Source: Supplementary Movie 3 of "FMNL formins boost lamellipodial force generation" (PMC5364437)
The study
The authors compare two formins, FMNL2 and FMNL3, as actin assembly factors with purified proteins, and test what they do in lamellipodia of migrating mouse melanoma cells and fibroblasts.

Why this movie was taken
It belongs to the purified-protein part; there are no cells. TIRF microscopy shows 1 µM rabbit skeletal muscle actin polymerizing with 5 µM profilin (PFN). Top left: no formin. The others contain 1 nM of a C-terminal formin fragment: FMNL2-8P (top right), FMNL2-21P (bottom left), FMNL3 (bottom right). 8P and 21P are versions with 8 or 21 consecutive prolines. Actin carries two dyes: ATTO488 (green, 10%) and ATTO565 (red, 5%). ATTO565-actin binds profilin poorly, so formin-elongated segments are expected to look green and freely growing ones reddish to yellow. Arrowheads are the authors' marks: green for formin-elongated, red for freely growing. Each panel is 80 × 80 µm; scale bar 10 µm. Images were acquired every 4 s; the clock shows min:s.

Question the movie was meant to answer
How do filaments grow with profilin alone and with each formin fragment, and does the growth mode of a filament change over time?

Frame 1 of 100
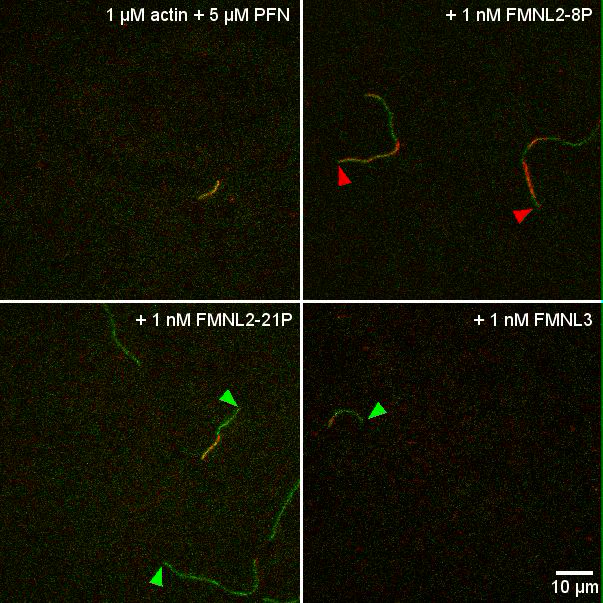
Purified actin is assembling into filaments that each carry a record of how they grew. From other work, profilin-bound monomers add almost only at barbed ends, and profilin suppresses spontaneous nucleation. A formin's FH2 dimer stays on the barbed end as it elongates, while its proline-rich FH1 region captures profilin–actin and hands it over. ATTO565-actin binds profilin poorly, so FH1 delivery should largely exclude it, whereas a free end incorporates both labels. The movie probes how fast each formin drives growth, how long it stays bound, and whether proline number matters.

Assembly is already under way, with few filaments per field. With profilin alone, one filament about 8 µm long carries both labels, as expected of free growth. Both marked FMNL2-8P filaments alternate between ATTO488-dominated and ATTO565-rich stretches, so their growth mode has probably already switched; the authors mark their current ends as free. In FMNL2-21P, long ATTO488-dominated filaments suggest sustained formin elongation, and one shorter filament has an ATTO565-rich base leading to a formin-marked tip, consistent with formin capturing a pre-existing barbed end. The short FMNL3 filament shows a similar transition. Growth rates cannot be judged from a single frame.

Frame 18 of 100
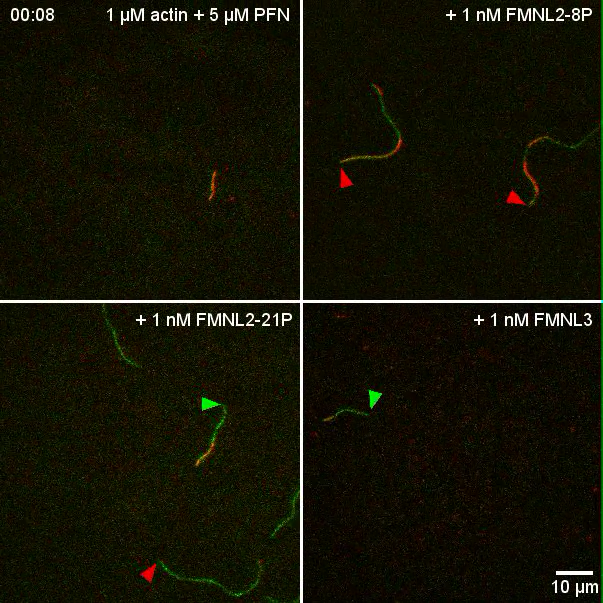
The key event is at one FMNL2-21P filament. The authors change the mark on its long, ATTO488-dominated strand from formin-bound to free, suggesting that the formin has just let go of the barbed end. The formin itself is unlabelled, and no ATTO565-rich segment is yet visible at this tip, so the colour record cannot confirm release. Later growth should show it.

The clock has advanced only to 8 s, so little elongation is expected. In other work, a free barbed end in about 1 µM actin adds roughly 10 subunits per second, or about 0.2 µm in 8 s. Accordingly, the profilin-only filament is still about 8 µm long, and the marked FMNL2-8P, shorter 21P and FMNL3 filaments show no clear lengthening. They mainly change curvature, probably by thermal bending. The profilin-only filament's redder look is probably imaging variation, since subunits already incorporated should not change identity along its whole length.

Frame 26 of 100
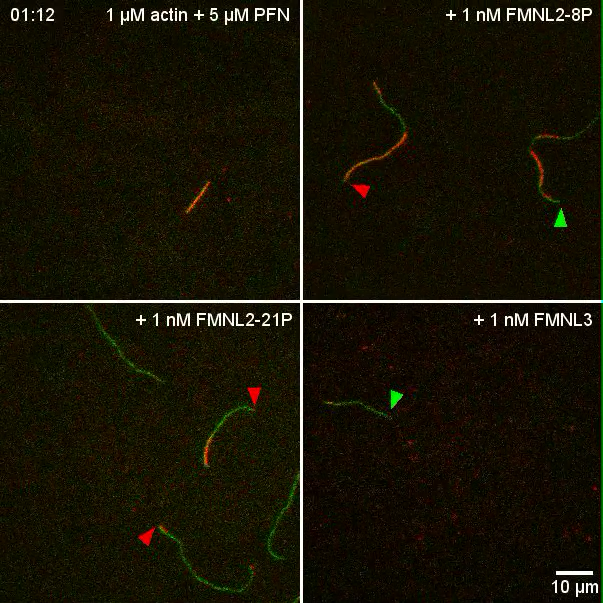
Individual barbed ends are switching growth mode, in both directions. The long FMNL2-21P strand now carries a short ATTO565-rich tip beyond its ATTO488-dominated body, which supports the release inferred earlier. The shorter 21P filament gains about 6 µm, and its tip is re-marked as free between 0:48 and 1:04; no clear ATTO565-rich segment is visible there yet. Conversely, one FMNL2-8P filament, previously marked free, is re-marked as formin-bound and has an ATTO488-dominated tip. This suggests that a formin from solution captured its barbed end.

The rates also separate. Over 64 s the profilin-only filament gains roughly 2.5 µm (about 15 subunits per second), whereas the formin-marked FMNL3 filament gains about 6 µm. Such acceleration fits FH1 concentrating profilin–actin near the barbed end. FMNL3 shows no release in this interval, but one filament is too few to compare processivity, and bending makes the lengths approximate.

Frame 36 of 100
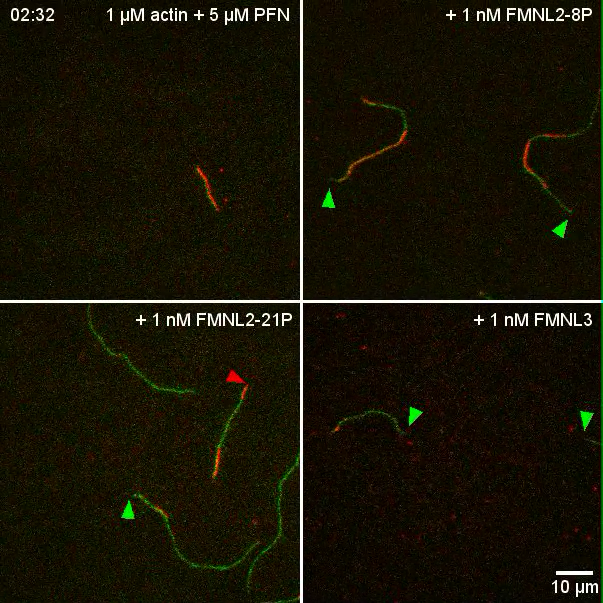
Barbed ends are cycling between free and formin-driven growth, and the polymer keeps the sequence. The long FMNL2-21P strand is re-marked as formin-bound between 1:36 and 1:52. By 2:32 its ATTO565-rich stretch lies behind a new ATTO488-dominated tip, so one filament now shows release, free growth and probable recapture by FMNL2-21P from solution. The shorter 21P filament confirms its suspected release: about 4 µm of ATTO565-rich polymer now caps its ATTO488-dominated segment.

The remaining free FMNL2-8P end is re-marked between 1:52 and 2:08, and its short, faint ATTO488-dominated tip suggests capture there too. The other 8P filament, still formin-marked, gains roughly 6–7 µm in 80 s, against 2.5–3 µm with profilin alone. Eight prolines therefore seem enough to speed growth.

The FMNL3 filament gains about 6 µm without visible release, so it keeps pace with the formin-marked 8P end, while a second formin-marked tip enters the field. Unmarked 21P strands extend further, but sliding into view could contribute, so ranking the formins is premature.

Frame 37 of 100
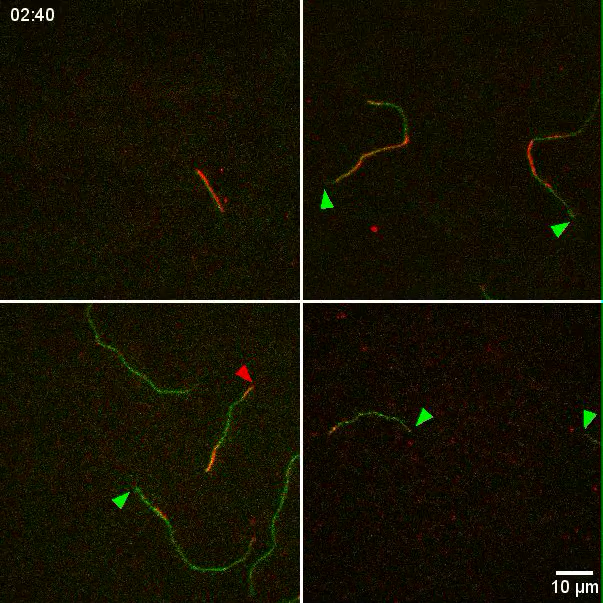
Each barbed end appears to keep its existing growth mode: no mark changes over these 8 s, so no release or capture is indicated. In the FMNL2-21P panel, the recaptured strand may have added a little under 1 µm of ATTO488-dominated polymer beyond its ATTO565-rich stretch. This fits continued formin elongation, although it is close to the measurement limit. The shorter 21P filament, still marked free, shows no clear gain, as expected when free growth would add only about 0.3 µm.

The larger movements are probably thermal bending. Actin filaments bend noticeably over about 10 µm, and here the FMNL3 filament's arch flattens while the shorter 21P filament kinks and swings. The FMNL3 tip therefore moves outward partly because the filament straightens, so its displacement overstates its growth. Through this bending, the labelled stretches keep their order along the filaments, as expected for a record fixed in the polymer.

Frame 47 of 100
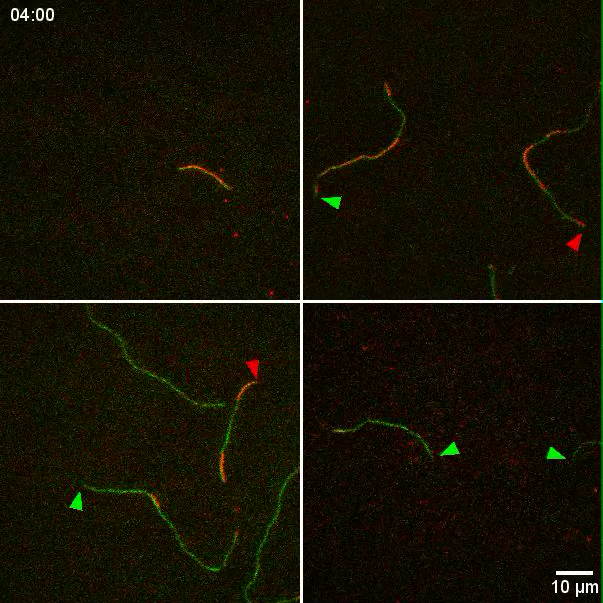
FMNL2-8P is letting go of barbed ends, and one end regains a formin within a minute, while the marked FMNL2-21P strand and FMNL3 tips stay formin-driven throughout. One 8P filament is re-marked as free between 2:56 and 3:04, and by 4:00 about 2–3 µm of ATTO565-rich polymer at its tip supports that release. The other is marked free by 3:12 and formin-bound again by 4:00. A short ATTO565-rich patch near its tip records the free episode, but the rebinding is too recent for the polymer to confirm.

FMNL2-21P adds about 10 µm of ATTO488-dominated polymer beyond the recaptured strand's ATTO565-rich stretch, an internal reference that sliding cannot fake. FMNL3 adds about 6 µm. The profilin-only filament and the free end on the shorter 21P filament each gain only about 3 µm, so fast growth follows formin occupancy. Eight prolines may support shorter runs, perhaps through weaker processivity, but there are too few filaments to establish this.

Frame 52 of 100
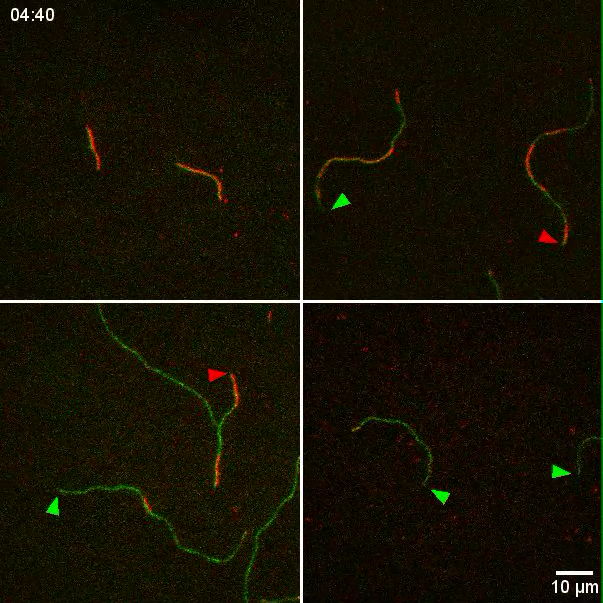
Every marked barbed end keeps its growth mode over these 40 s, and the polymer being added matches the marks. FMNL2-21P extends the recaptured strand by about 5 µm of ATTO488-dominated polymer, while the marked central FMNL3 filament gains roughly 3 µm despite strong bending. The profilin-only filament and the two free ends in the FMNL2 panels add only about 1–2 µm, with ATTO565-rich caps growing at those free ends. On the other 8P filament, a faint ATTO488-dominated tip now extends beyond the ATTO565-rich patch, supporting the recent rebinding.

A second filament appears with profilin alone and goes from about 4 to 12 µm within 8 s. Free growth would add about 0.3 µm, so this filament probably grew in solution and settled into the TIRF layer.

The Y shape in the 21P panel is not a branch: a separate strand's tip has swung onto the shorter filament, and no branching factor is listed.

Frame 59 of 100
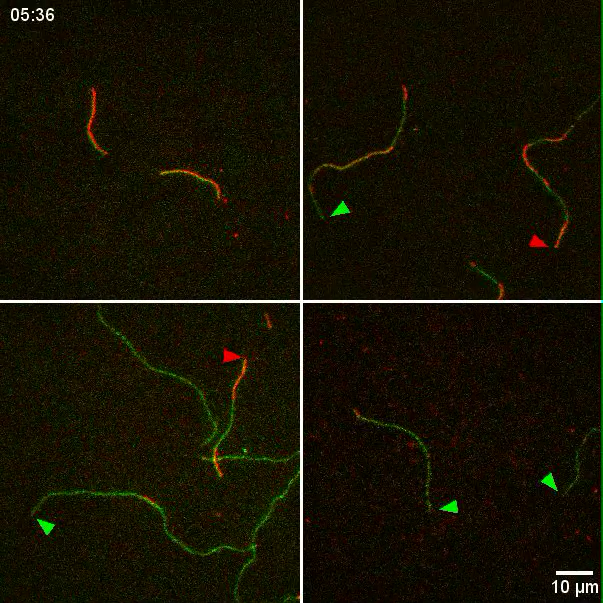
Formin-held barbed ends again outgrow free ones, and no marked end changes mode over these 56 s. The recaptured FMNL2-21P strand gains roughly 7 µm of ATTO488-dominated polymer beyond its ATTO565-rich stretch, and the central FMNL3 filament lengthens by about 6 µm while its arch straightens. The formin-marked FMNL2-8P filament extends about 4–5 µm past its ATTO565-rich patch, which makes the recent rebinding convincing. The free ends in both FMNL2 panels and the older profilin-only filament gain only about 2 µm, near 13 subunits per second.

The newer profilin-only filament jumps from about 12 to 17 µm within 8 s, then grows slowly, supporting the idea that it was settling into the TIRF layer. The 21P strand that crosses the shorter filament also arrives too fast for polymerization, so this is an overlap; the earlier Y comes apart, as a true branch would not readily do. A third 8P filament moves farther into view with alternating stretches, probably recording the same cycling.

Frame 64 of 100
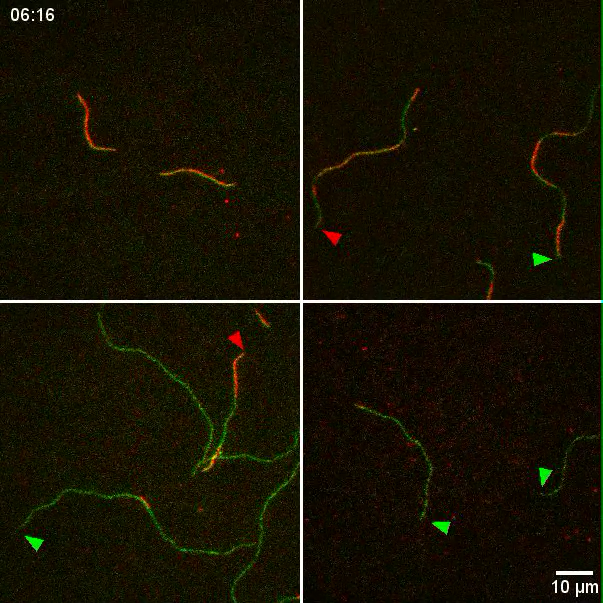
The two marked FMNL2-8P filaments exchange states, one apparently losing its formin while the other gains one, as expected if each barbed end binds and releases independently. The formin-driven end is re-marked free between 5:36 and 5:44, after a run of roughly 1.6–1.9 minutes. It then gains only about 1–2 µm, which fits release, but no clear ATTO565-rich cap is visible there yet. The other end, free for about three minutes, is re-marked formin-bound between 6:00 and 6:08, and a very short ATTO488-dominated tip now appears beyond its ATTO565-rich stretch. That tip supports recapture only weakly. The long wait, against less than a minute at the first end earlier, shows that free episodes vary widely in length.

The marked FMNL2-21P and FMNL3 ends remain formin-driven, with the recaptured 21P strand gaining about 4–5 µm and the central FMNL3 filament about 3 µm. The older profilin-only filament and the free 21P end gain roughly 1–2 µm. More cycling by 8P fits shorter runs, but the sample is still small.

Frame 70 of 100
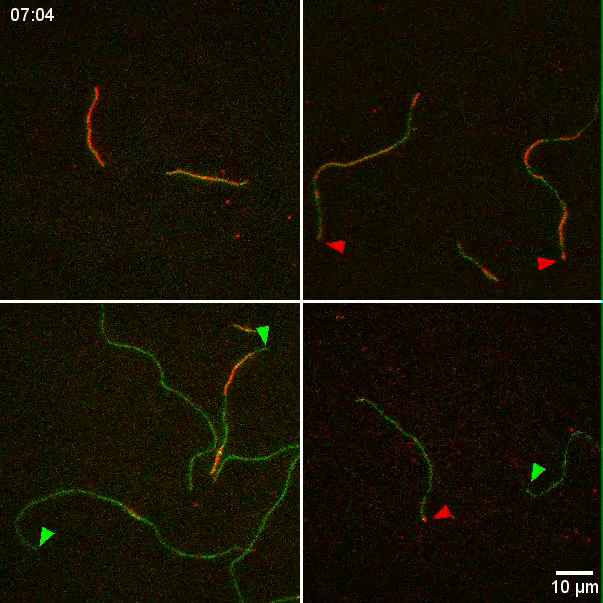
Formin occupancy turns over at three marked barbed ends, and FMNL3 shows its first apparent release. The central FMNL3 filament is re-marked free between 6:32 and 6:40, after about 6.5 minutes of formin-marked growth. It then barely lengthens, and a small ATTO565-rich spot now sits at its tip. FMNL3 is therefore probably highly processive but not permanently attached.

In the same 8 s, the shorter FMNL2-21P filament is re-marked formin-bound after more than five minutes free. A new ATTO488-dominated tip of about 3 µm now extends beyond its ATTO565-rich stretch, supporting recapture. The right-hand FMNL2-8P end is re-marked free after a run of only about 24–40 s, and its tip is again ATTO565-rich. The other 8P end remains free, and its tip is beginning to look ATTO565-richer, in line with its earlier release.

The long 21P strand stays formin-marked and gains about 7–8 µm, against 1–2 µm with profilin alone. Shorter 8P runs still fit weaker processivity, but from few filaments.

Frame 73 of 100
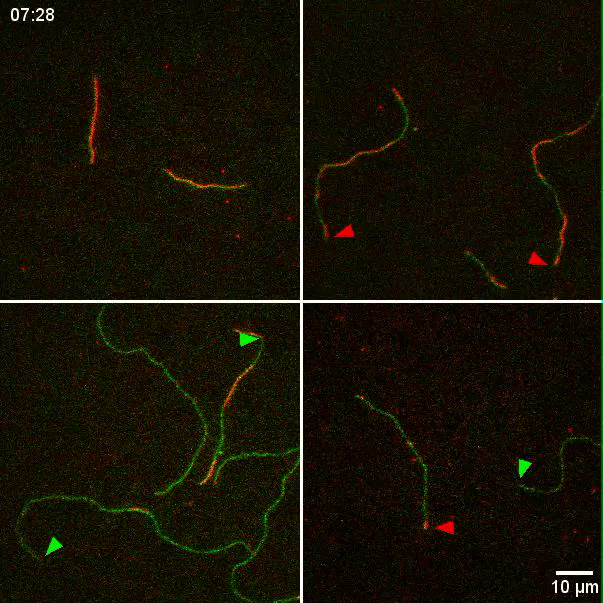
Every marked barbed end keeps its growth mode over these 24 s, and the polymer being added strengthens recent inferences. On the shorter FMNL2-21P filament, the ATTO488-dominated tip beyond the ATTO565-rich stretch lengthens by roughly 2–3 µm, making recapture convincing. The long 21P strand gains a similar amount.

The central FMNL3 filament lengthens little beyond its straightening. The ATTO565-rich spot stays at its tip and is now about 1–2 µm long, as expected for free growth since the 6:32–6:40 release. The left-hand FMNL2-8P end now has a clearer ATTO565-rich cap, which supports its release at 5:36–5:44. Free ends and the older profilin-only filament add about 1 µm or less, close to measurement error.

The shorter 21P tip now meets a separate short, ATTO565-rich filament; this is contact or overlap, not a new free-growth cap. The unmarked 21P strand that crossed this filament's base swings clear, confirming overlap rather than branching.

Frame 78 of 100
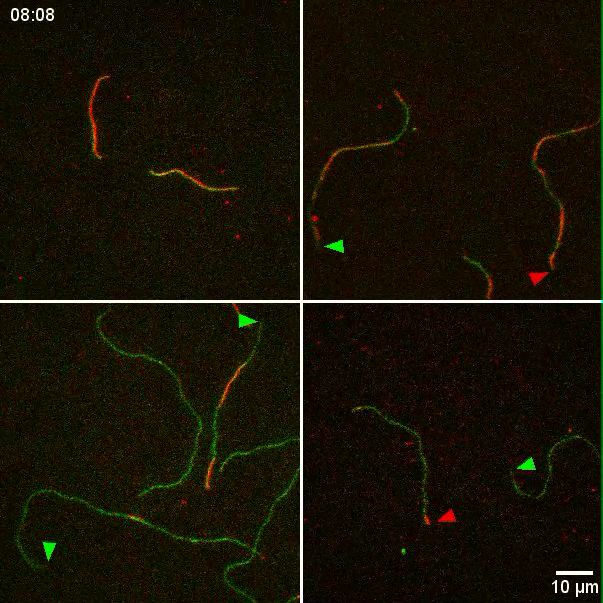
A free FMNL2-8P barbed end appears to regain a formin. The left-hand end is re-marked formin-bound between 7:36 and 7:44, about two minutes after its marked release. A short, faint ATTO488-dominated tip now extends beyond its ATTO565-rich cap, so this filament again records formin growth, release, free growth and probable recapture. With only 1 nM formin, an empty end probably waits for a chance encounter, which would explain why free episodes vary so much in length.

The other marked ends keep their modes. Both formin-marked FMNL2-21P ends add roughly 4–5 µm of ATTO488-dominated polymer beyond their ATTO565-rich stretches, against 1.5–2 µm for the profilin-only filaments. The free right-hand 8P end adds about 1 µm to its ATTO565-rich cap. The released FMNL3 end stays ATTO565-rich and barely lengthens, with no sign of recapture after about 90 s. The other FMNL3 filament stays formin-marked and curls into a deeper loop, but sliding into view may add to its apparent growth.

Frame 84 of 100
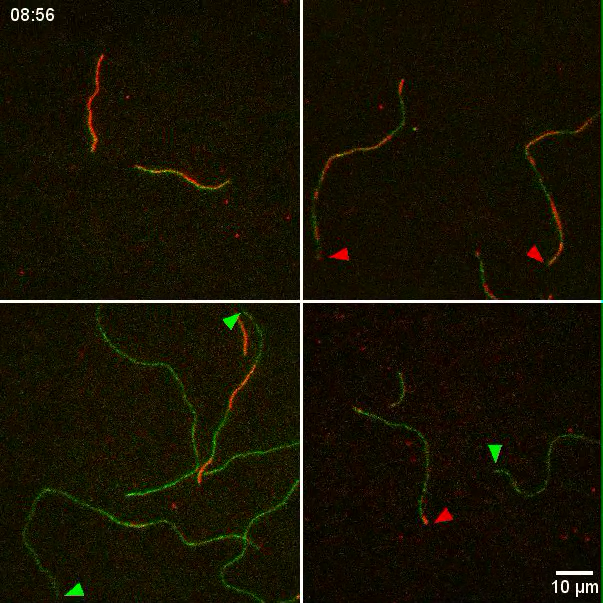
FMNL2-8P again holds a barbed end only briefly. The left-hand end is re-marked free between 8:24 and 8:32, after a formin-marked run of roughly 40–60 s. Its faint tip now looks slightly ATTO565-rich, though too little polymer has been added to confirm release. The right-hand 8P end stays free with an ATTO565-rich cap.

Both FMNL2-21P ends remain formin-driven, each adding about 5–6 µm beyond its ATTO565-rich stretch, against 2–2.5 µm for the profilin-only filaments. The marked FMNL3 tip gains perhaps 2 µm as its loop opens, so bending accounts for much of its movement.

The released FMNL3 end shows no measurable gain. It added about 1.5–2 µm of ATTO565-rich polymer in roughly the first 50 s after release, as a free end should, and then stopped, whereas continued free growth would have added nearly 5 µm by now. The end has therefore probably stalled. Its cap stays in view, so simply growing out of the TIRF layer is less likely.

A new FMNL3 filament, already about 10–11 µm long, appears within 8 s, so it probably elongated in solution before settling. It carries both labels, with more ATTO565 than the formin-elongated FMNL3 bodies but much less than a free-grown cap, so its growth history is uncertain.

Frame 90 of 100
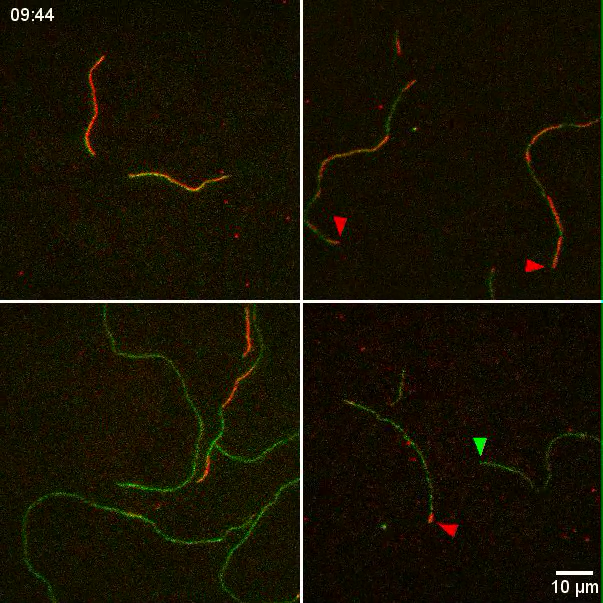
FMNL2-8P's latest release now has polymer to back it. The left-hand end, marked free since about 8:30, gains roughly 1.5–2 µm, and its tip has become ATTO565-rich beyond an ATTO488-dominated stretch. The right-hand 8P end keeps adding to its ATTO565-rich cap. Both match the slow profilin-only filaments, which gain about 1–1.5 µm in 48 s.

FMNL3 remains formin-driven at its marked end, gaining perhaps 3–4 µm, though part of the loop fades, probably by leaving the TIRF layer. The released FMNL3 filament does not lengthen over three minutes after release, which strengthens the case for a stalled or hidden end. The small FMNL3 filament that settled earlier also barely lengthens, so ongoing formin growth there is doubtful.

The marks vanish from both FMNL2-21P tips because these grow or swing out of the field by 9:20; this is not release. Crossing 21P strands rearrange their contacts, again indicating overlap rather than branching.

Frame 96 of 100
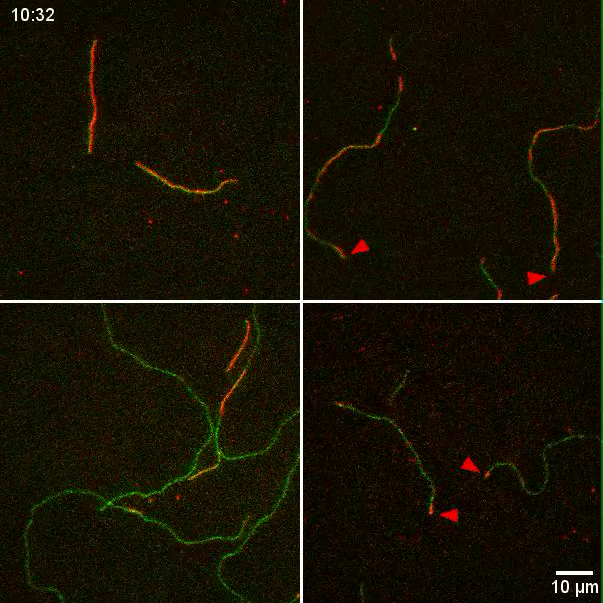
FMNL3 now shows a second apparent release. The looped filament's end is re-marked free between 9:52 and 10:00, after more than seven and a half minutes of uninterrupted formin marking since it entered the field. The filament then lengthens by only about 1 µm, and by 10:32 a small ATTO565-rich spot sits at its tip, as expected once FH1 delivery stops. Both followed FMNL3 runs thus lasted over six minutes, against roughly half a minute to just over two minutes for the FMNL2-8P runs with a marked start and end. The loop's faded stretch is visible again, so it had left the TIRF layer. The earlier-released FMNL3 end still does not lengthen.

Both 8P ends stay free, and the left-hand ATTO565-rich cap extends slightly. A further 8P filament, now visible beyond the left-hand filament's base, carries an ATTO565-rich stretch next to a fainter, ATTO488-dominated one, again suggesting switching. The profilin-only filaments gain about 1–2 µm.

FMNL2-21P strands now run together, so I cannot reliably assign their tips or growth.

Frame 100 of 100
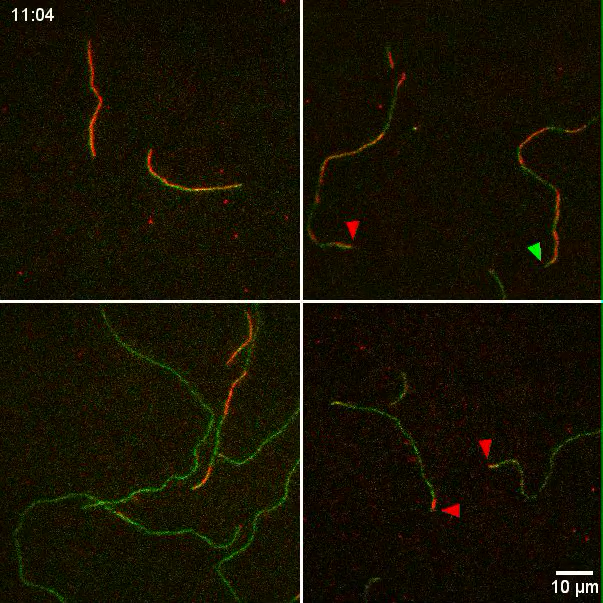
A free FMNL2-8P end probably recaptures a formin as the movie closes. The authors re-mark the right-hand end as formin-bound by 10:40, after nearly four minutes free, and by 11:04 a short, faint ATTO488-dominated tip extends beyond its ATTO565-rich stretch. That is too little polymer to establish sustained fast growth. The other 8P end and both FMNL3 ends stay marked free and keep ATTO565-rich tips, with little measurable lengthening, and the profilin-only filaments gain about 1 µm or less.

An ATTO565-rich end in the FMNL2-21P panel swings clear of the strands beside it, another sign of overlap rather than branching. It is probably the shorter filament's original base, because the alternating stretches leading from it match that filament's growth history.

Overall, the marked filaments switch reversibly between slow free growth and faster formin-driven growth. FMNL2-21P and FMNL3 sustain long runs and FMNL2-8P mostly short ones, suggesting that proline number influences processivity, though few filaments support this.

